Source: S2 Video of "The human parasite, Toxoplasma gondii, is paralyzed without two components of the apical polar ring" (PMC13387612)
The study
The authors identify proteins of the apical polar ring, a ring at the front end of the parasite where the cortical microtubules are anchored. They delete some of these proteins, alone or in pairs, and test parasite growth, movement, actin, conoid extension and secretion.

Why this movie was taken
It is the wild-type (RHΔku80 parental) reference for the actin experiments on mutants. Parasites inside host cells (cultures are kept in human foreskin fibroblasts) transiently express actin-Cb-mE, an mEmerald-tagged actin nanobody that preferentially associates with filamentous actin. They are treated with 5 µM A23187, a calcium ionophore that raises calcium in the parasite cytoplasm; when it was added relative to the first frame is not stated. Left panel: actin-Cb-mE fluorescence in greyscale. Right panel: the same field, fluorescence in green over the DIC (transmitted light) image. The printed clock is min:s, from 00:00 to 02:56; 65 frames. No scale is given.

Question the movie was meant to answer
In wild-type parasites treated with ionophore, where is the actin probe signal within each parasite, does it change over time, and what do the parasites do?

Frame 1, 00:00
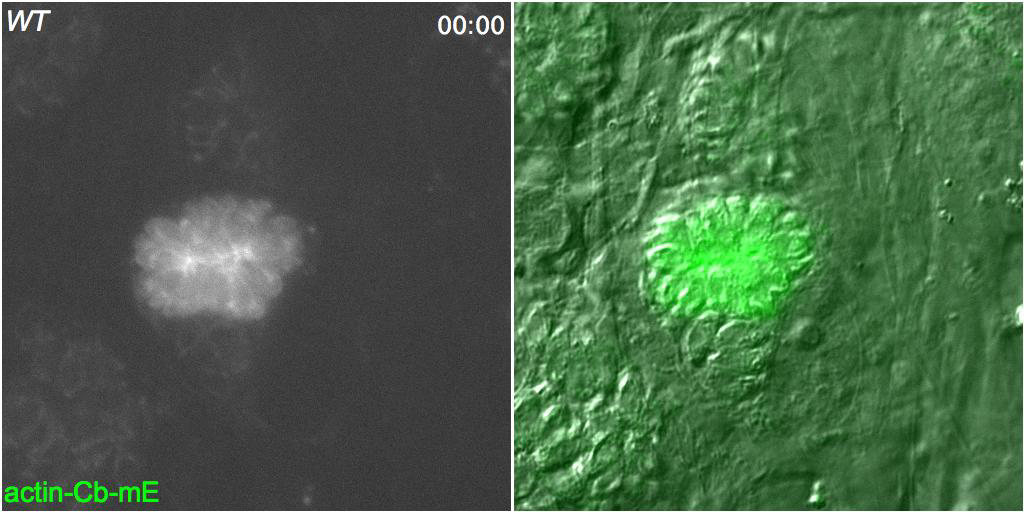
Toxoplasma tachyzoites are dividing inside a parasitophorous vacuole in a host fibroblast. Daughters stay joined at their basal ends around a residual body, so they form a rosette with their apical ends, which carry the conoid and apical polar ring, facing outward. In other work, actin filaments link vacuole-mates through this centre. When calcium rises, parasites secrete micronemes, extend the conoid and start gliding: formin at the apex nucleates actin, and myosin beneath the plasma membrane drives filaments and attached adhesins rearward. Ionophore imposes that calcium signal here, so the movie can show where wild-type parasites place their F-actin as they activate and leave the host cell.

At this moment the parasites still look resident. One large vacuole holds a tightly packed rosette with elongated bodies radiating to a scalloped edge. The actin probe fills each cell body and is strongest along the middle, where the basal ends converge, consistent with F-actin in the residual body and intravacuolar connections, though overlapping cells would also add brightness there. The diffuse part is probably unbound probe. No distinct apical or basal cap stands out in individual parasites. Neighbouring vacuoles are almost dark, as expected when transient expression reaches only some parasites; their faint thread-like signal could be weak expression or autofluorescence.

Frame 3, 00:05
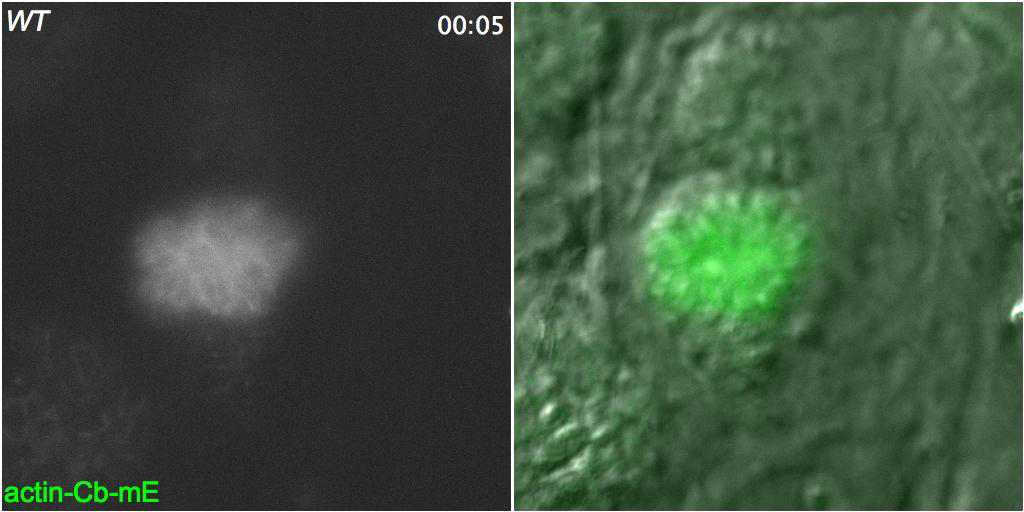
The parasites have not visibly activated: the rosette keeps its outline and position, its members still radiate from a shared centre, and none has begun to glide or leave the vacuole. The vacuole is therefore still holding its parasites together at this point. That fits either a calcium signal that has not yet built up or the lag, known from other work, between the calcium rise and motility.

The actin probe loses its bright central band and looks more even across the rosette, but this cannot be read as F-actin disassembling around the residual body. Focus shifted over these seconds, blurring host cell and neighbouring vacuoles as well, so signal from different depths is now mixed. Faint radial streaks still mark individual parasite bodies, and no apical or basal accumulation can be distinguished. Whether the central actin connections persist has to wait for a sharper view.

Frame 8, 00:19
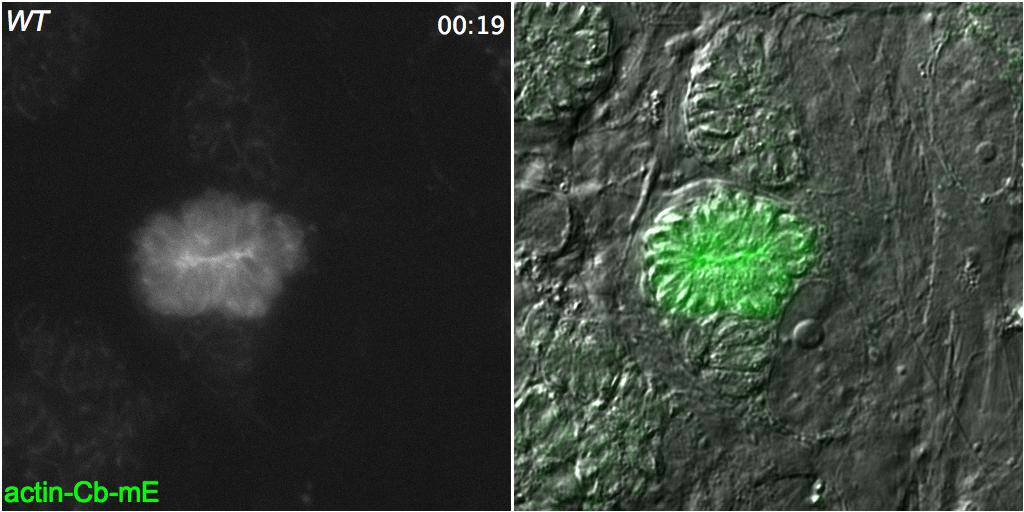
The parasites are still resident and joined through an F-actin-rich centre. As focus recovers, the actin probe resolves into a thin, jagged line where the basal ends of the two facing rows of parasites meet, with short offshoots running between the bodies. Such a narrow structure is hard to explain by overlapping cells, so it supports filaments in the residual body and intravacuolar connections. The loss of this band at 00:05 was therefore most likely optical, and its sharpening now, in step with the host cell coming into focus, is no evidence of new assembly.

Each parasite keeps its place with its apical end at the scalloped rim, and none glides, twists or separates. Diffuse probe fills the bodies without a clear basal or apical cap, so no redistribution of F-actin for motility is detectable yet. Neighbouring vacuoles also remain packed, which suggests that parasites across the field, not only the probe-bright ones, have yet to begin egress.

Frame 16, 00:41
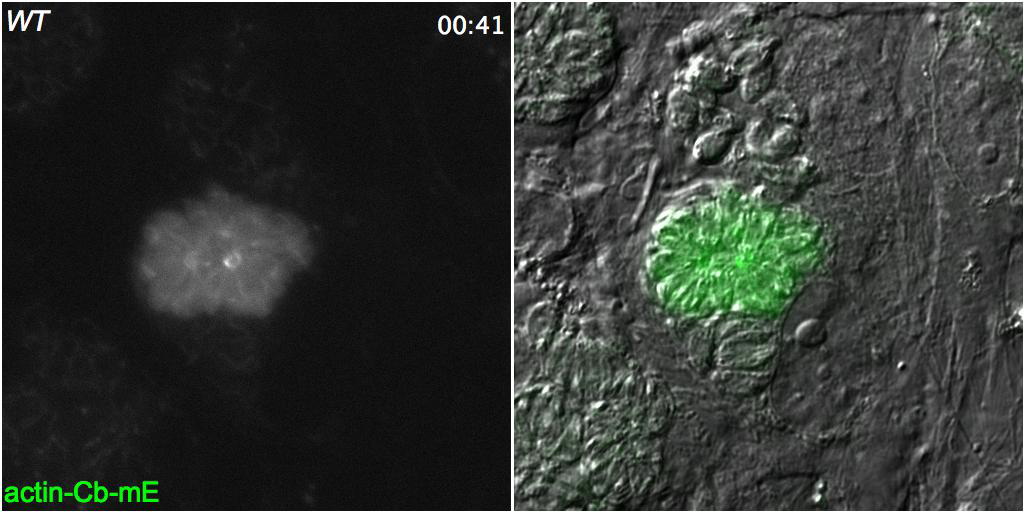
The ionophore signal has now taken effect: parasites in the probe-dim vacuole next to the bright rosette have begun to break out of their packing. They stay ordered until about 00:30, loosen by 00:33, and by 00:38 to 00:41 are separate, plump or curled bodies with gaps between them. Such rapid dispersal suggests that motility has started, probably after secreted perforin-like protein weakened the vacuole membrane. Whether any has left the host cell is unclear.

The bright rosette holds its place, so vacuoles respond asynchronously, but its actin is reorganising. The jagged central line fades steadily from about 00:22 and sinks into the body signal by about 00:30, as a small bright ring emerges in the centre and then strengthens; a fainter focus beside it begins to brighten around 00:38. Because parasite outlines stay sharp and the diffuse body signal hardly changes, focus is a less likely explanation than at 00:05. In other work, ionophore collapses the intravacuolar network within 10 to 60 seconds, before motility begins (PMC5375643). The ring may be F-actin around a residual body, or basal ends gathered around one.

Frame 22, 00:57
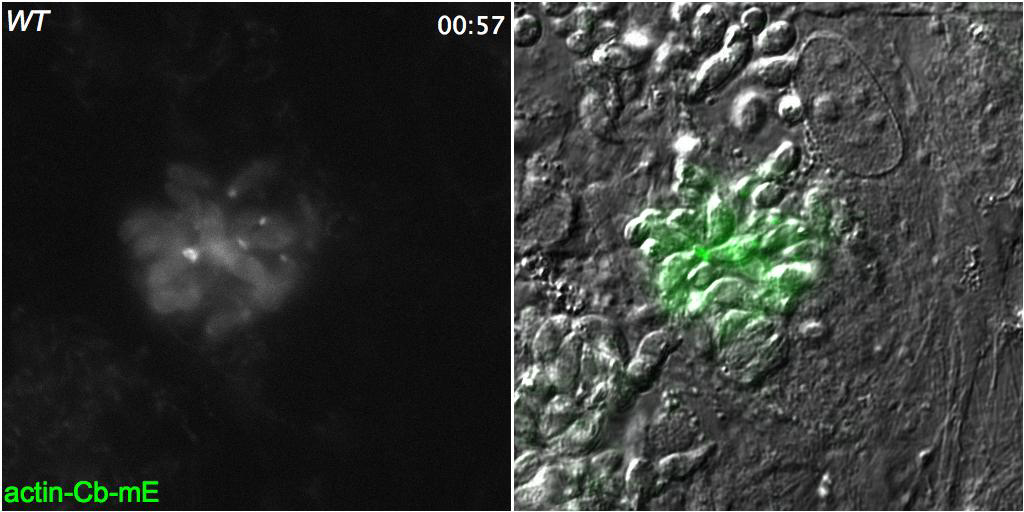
The labelled parasites now activate and break apart, and F-actin gathers at their shared centre before they move. From 00:44 to 00:52 the rosette stays packed while the ring fills in, the second focus strengthens beside it and a small spot brightens nearby; each large focus gains at least sixfold from its low point near 00:30 to 00:35. The edge loosens at 00:55, and by 00:57 parasites have separated and several project outward.

As they part, one large focus gives way to scattered puncta, some apparently at inward-facing, presumably basal, ends; the other focus persists. This suggests that the foci were at least partly many basal accumulations pooled where the parasites met, as expected if myosin sweeps filaments rearward; in other work this accumulation also begins shortly before egress (PMC6372287). Simple collapse of the old network explains less, because the line had faded before most of this signal built up.

The neighbouring vacuoles disperse in turn, one by 00:46 to 00:49 and another loosening from about 00:52, so wild-type activation is staggered by seconds. The host nucleus beside them gains a sharp outline from 00:44 to 00:46 while nearby cytoplasm keeps its contrast, so focus is unlikely; escaping parasites or their secretions have probably permeabilised the host cell.

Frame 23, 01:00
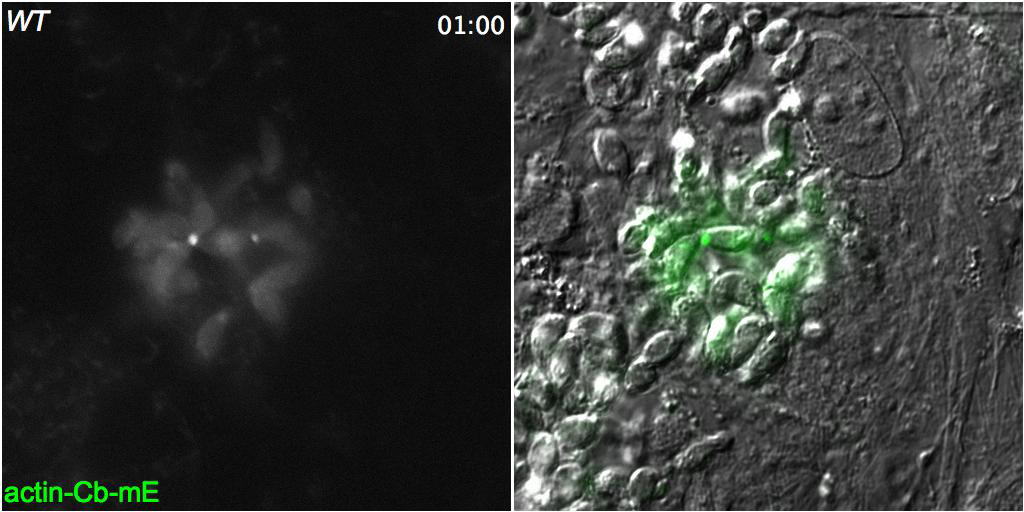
The wild-type parasites are now dispersing under their own motility, and the rosette's shared centre is coming apart. A gap opens where the bodies had converged. On the side toward the host nucleus, a labelled parasite extends outward and bends along the nuclear edge, having apparently advanced most of a body length in about three seconds. That speed suggests active gliding by actin and myosin rather than passive spreading after vacuole rupture. The compact group beside the rosette also resolves into separate bodies.

F-actin remains concentrated in small foci while the cell bodies keep only diffuse probe. The brightest focus becomes rounder and sits at one tip of a slender parasite crossing the cleared centre; a second lies just beyond its other tip. The first could be a basal accumulation, but the parasite's polarity is unclear, and either focus could belong to a neighbour or a residual body. Fewer puncta are visible than at 00:57, but parasites are moving through the focal plane, so this does not show that filaments disassembled.

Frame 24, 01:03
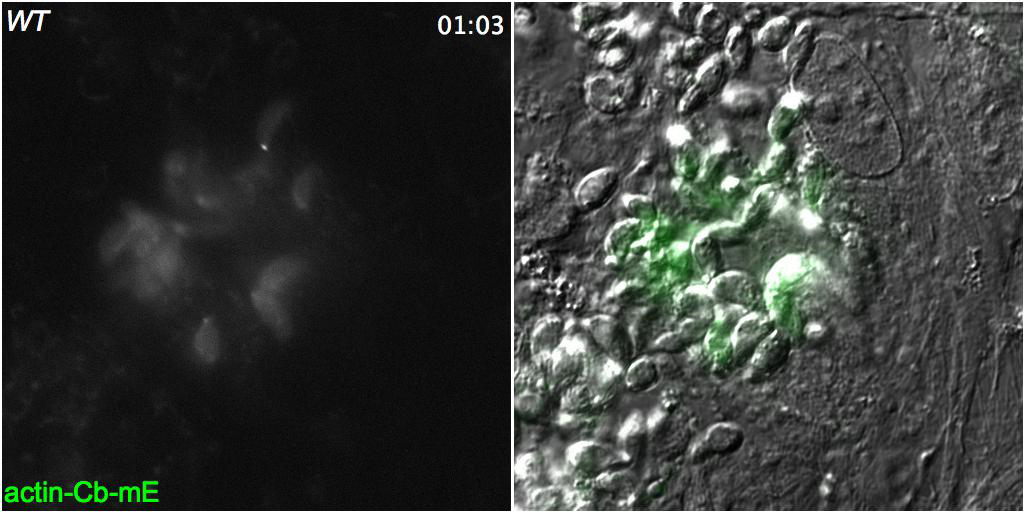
Motile parasites are emptying the vacuole's centre, and F-actin now appears at the rear of individual cells. The labelled parasite beside the host nucleus has shifted farther outward by part of a body length, and a sharp actin focus sits at its inward, trailing end. Another labelled parasite on the opposite side has a fainter spot at its inward tip. Both positions fit basal accumulation, probably of filaments carried rearward by myosin. However, a second body abuts the first parasite's rear, so that focus could belong to the neighbour.

The slender labelled parasite no longer crosses the centre, and both foci at its ends are gone from there. They may have left with moving cells or dropped out of focus, so this does not show disassembly; it does weaken the idea of a fixed residual-body deposit. A sharply bent, nearly unlabelled body, or two touching parasites, now borders the gap. Other labelled parasites remain clustered on the far side, so departure is uneven even within one rosette.

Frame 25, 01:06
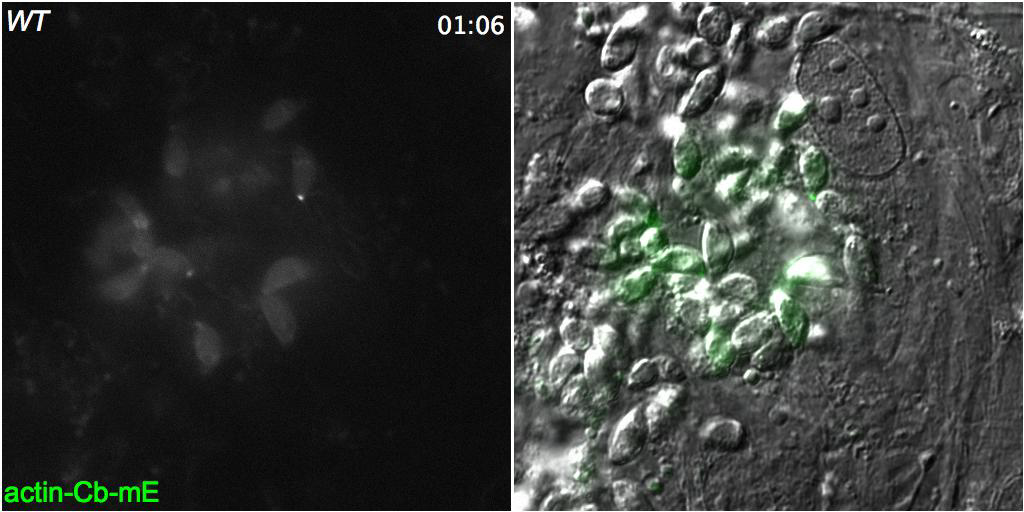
The labelled parasites are becoming independent motile cells, and F-actin appears as a single tip focus in some of them. The cluster on the side away from the host nucleus has opened into distinct bodies, several still converging at their inward ends. A touching pair across the cleared centre forms a V with its tips together, so some basal contacts may outlast the loss of rosette order. Some of this separation reflects sharper focus.

Near the nucleus, a second labelled parasite has shifted outward by about a third of a body length and now carries a bright focus at its trailing tip, supporting basal accumulation by rearward actin transport, although an unlabelled parasite touches that tip. A fainter focus marks the centre-facing tip of a parasite in the opened cluster. The parasite that seemed to carry the focus at 01:03 has advanced slightly without a visible one; the spot may have belonged to its neighbour, left focus or dispersed. The bent body bordering the gap is replaced by an upright oval parasite, consistent with continued flexing or departure.

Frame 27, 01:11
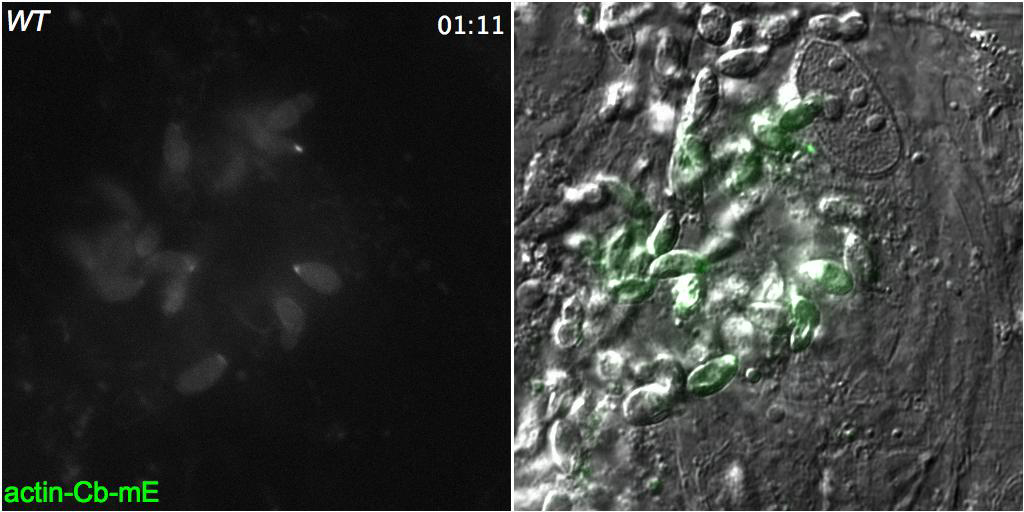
The strongest evidence so far for basal F-actin in wild-type parasites comes from the touching pair across the cleared centre. One partner swings apart and advances outward by about a third of a body length. A sharp focus appears at its inward, trailing tip and travels with it, with no visible neighbour at that tip. This fits filaments swept rearward by myosin during gliding, and argues against a fixed residual-body deposit. Another labelled parasite slides away from the cluster by over half a body length, with only a faint spot at its trailing tip, so the accumulation varies or lies partly out of focus.

In the opened cluster, a small focus stays put where two labelled parasites meet, so accumulation does not depend on departure. Near the nucleus, a bright focus now sits farther outward but its owner is unclear, which weakens that cell as evidence. The upright oval parasite has left the gap, and dispersal continues in neighbouring vacuoles.

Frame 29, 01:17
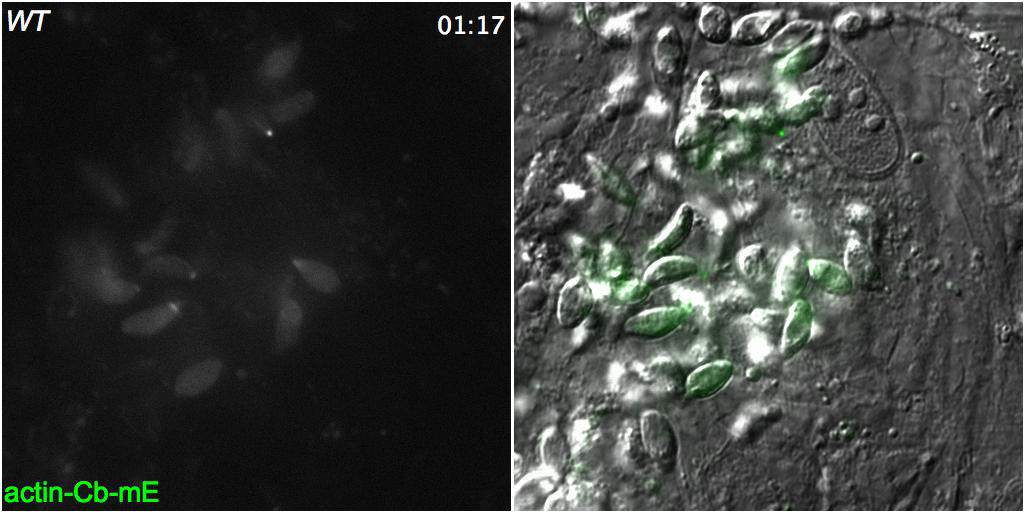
The labelled parasites in the opened cluster now show that a shared actin focus can be two basal accumulations. At 01:11 one spot marked where two of them met. The lower parasite swings away and slides outward by about half a body length, and by 01:17 each partner has its own focus at its inward tip. This supports the pooled-foci reading from 00:57. The arched partner keeps its spot while barely moving, so an accumulation can persist without rapid gliding.

Gliding looks intermittent: the two parasites that advanced before 01:11 have nearly stopped. The focus on one has softened into a tapered tip and the faint spot on the other is lost, perhaps through reduced rearward actin flow, filament turnover or tilt out of focus.

Near the nucleus, a labelled parasite emerges along the nuclear edge. The bright focus there shifts by about half a body length away from the nucleus, at the tapered end of a dim, blurred body on its far side. That body probably owns it, and the focus would then be trailing.

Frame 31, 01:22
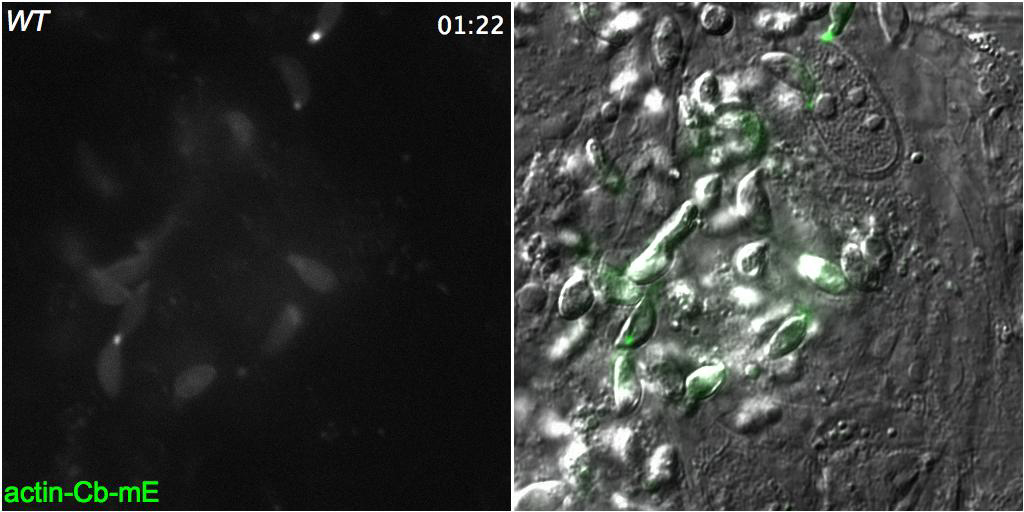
Basal F-actin now travels with gliding wild-type parasites near the nucleus, where ownership was previously doubtful. A labelled parasite beside the nucleus moves off by more than half a body length in each of two successive steps, its trailing tip carrying one of the brightest foci so far. That focus appears within about three seconds as the parasite advances, which fits rapid rearward sweeping of filaments by myosin, although it may also have come into focus. A second labelled parasite there holds position until 01:20, then turns along the nuclear edge and advances with a smaller trailing spot.

In the opened cluster, the lower partner pivots, then slides outward by about a body length with its inward focus following. The arched partner rotates and follows, ending with its leading tip against that focus. Its own spot is no longer visible, perhaps through turnover or tilt. Parasites elsewhere, including one toward the vacuole's outer edge, barely move, so gliding remains intermittent and individual.

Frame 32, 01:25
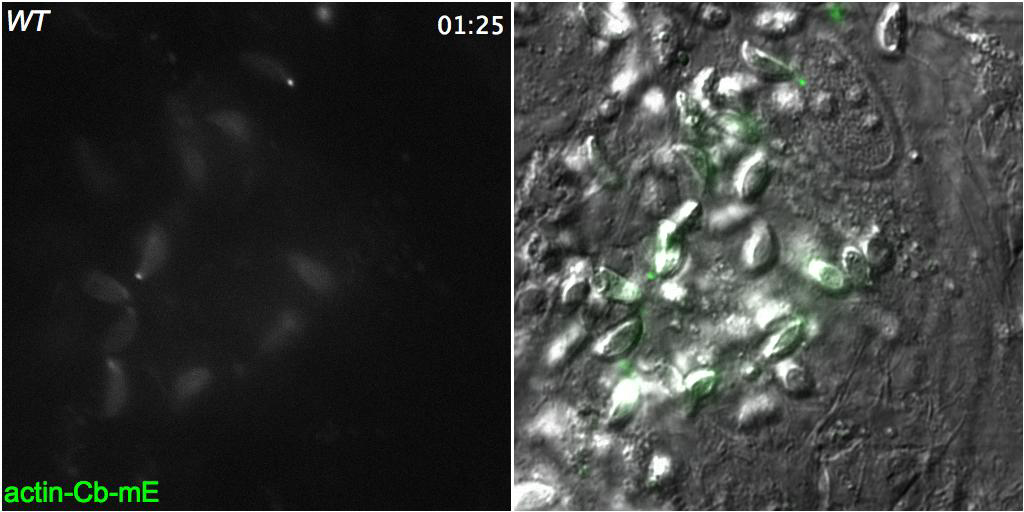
Basal F-actin now marks several wild-type parasites gliding in different directions. In the opened cluster, a labelled parasite that had lain against its neighbours slides back toward the old centre by over half a body length, and a sharp focus appears at its trailing tip. Rearward sweeping by myosin could build this within seconds, although the tip may also have been hidden by overlap or focus. Moving inward with the focus still behind it argues that the accumulation follows the parasite's polarity rather than the vacuole's geometry.

The lower partner slides a further half body length from the arched one, and the focus between them goes with it, dimmer and more diffuse, supporting its ownership. The arched partner shows only a faint spot at its opposite tip.

Near the nucleus, the leading parasite has almost left the field, with its focus trailing and blurred. The second advances over half a body length, its trailing spot now much brighter. Labelled parasites on the nuclear side of the cluster barely move.

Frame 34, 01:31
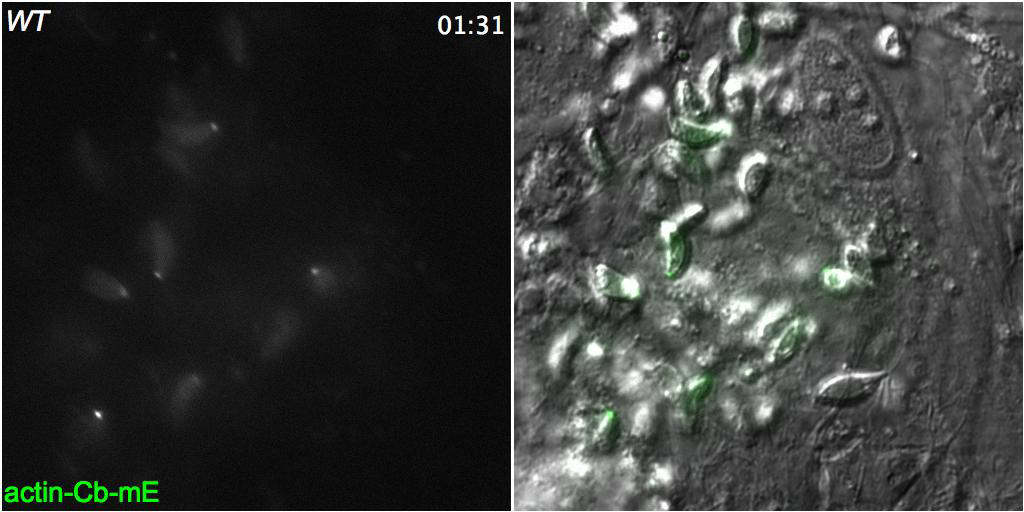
F-actin at the trailing end appears, sharpens and is lost in individual wild-type parasites as they change pace. The lower partner slides away by about a body length before 01:28, and its diffuse focus becomes sharp and very bright behind it; it then almost stops, with the focus still bright at 01:31. Near the nucleus, a cluster member that had barely moved starts gliding away from the nucleus, and a trailing focus appears within about three seconds. By contrast, the second parasite beside the nucleus turns, slows and loses its spot. This fits rearward sweeping by myosin balanced by filament turnover, though tilt could hide a focus.

The returning parasite pivots almost in place with a dimmer focus at its tip, confirming ownership. The arched partner leaves focus or departs, and its stationary neighbour has a small, brightening inward-tip spot, so the faint spot assigned to the arched partner at 01:25 may have been the neighbour's. On the far side, the former pair partner, whose focus had faded away by 01:25, regains one at the same inward tip as it shifts slightly outward. Its body also foreshortens, so tilt may have revealed the focus rather than new assembly. An unlabelled parasite also glides beyond the group.

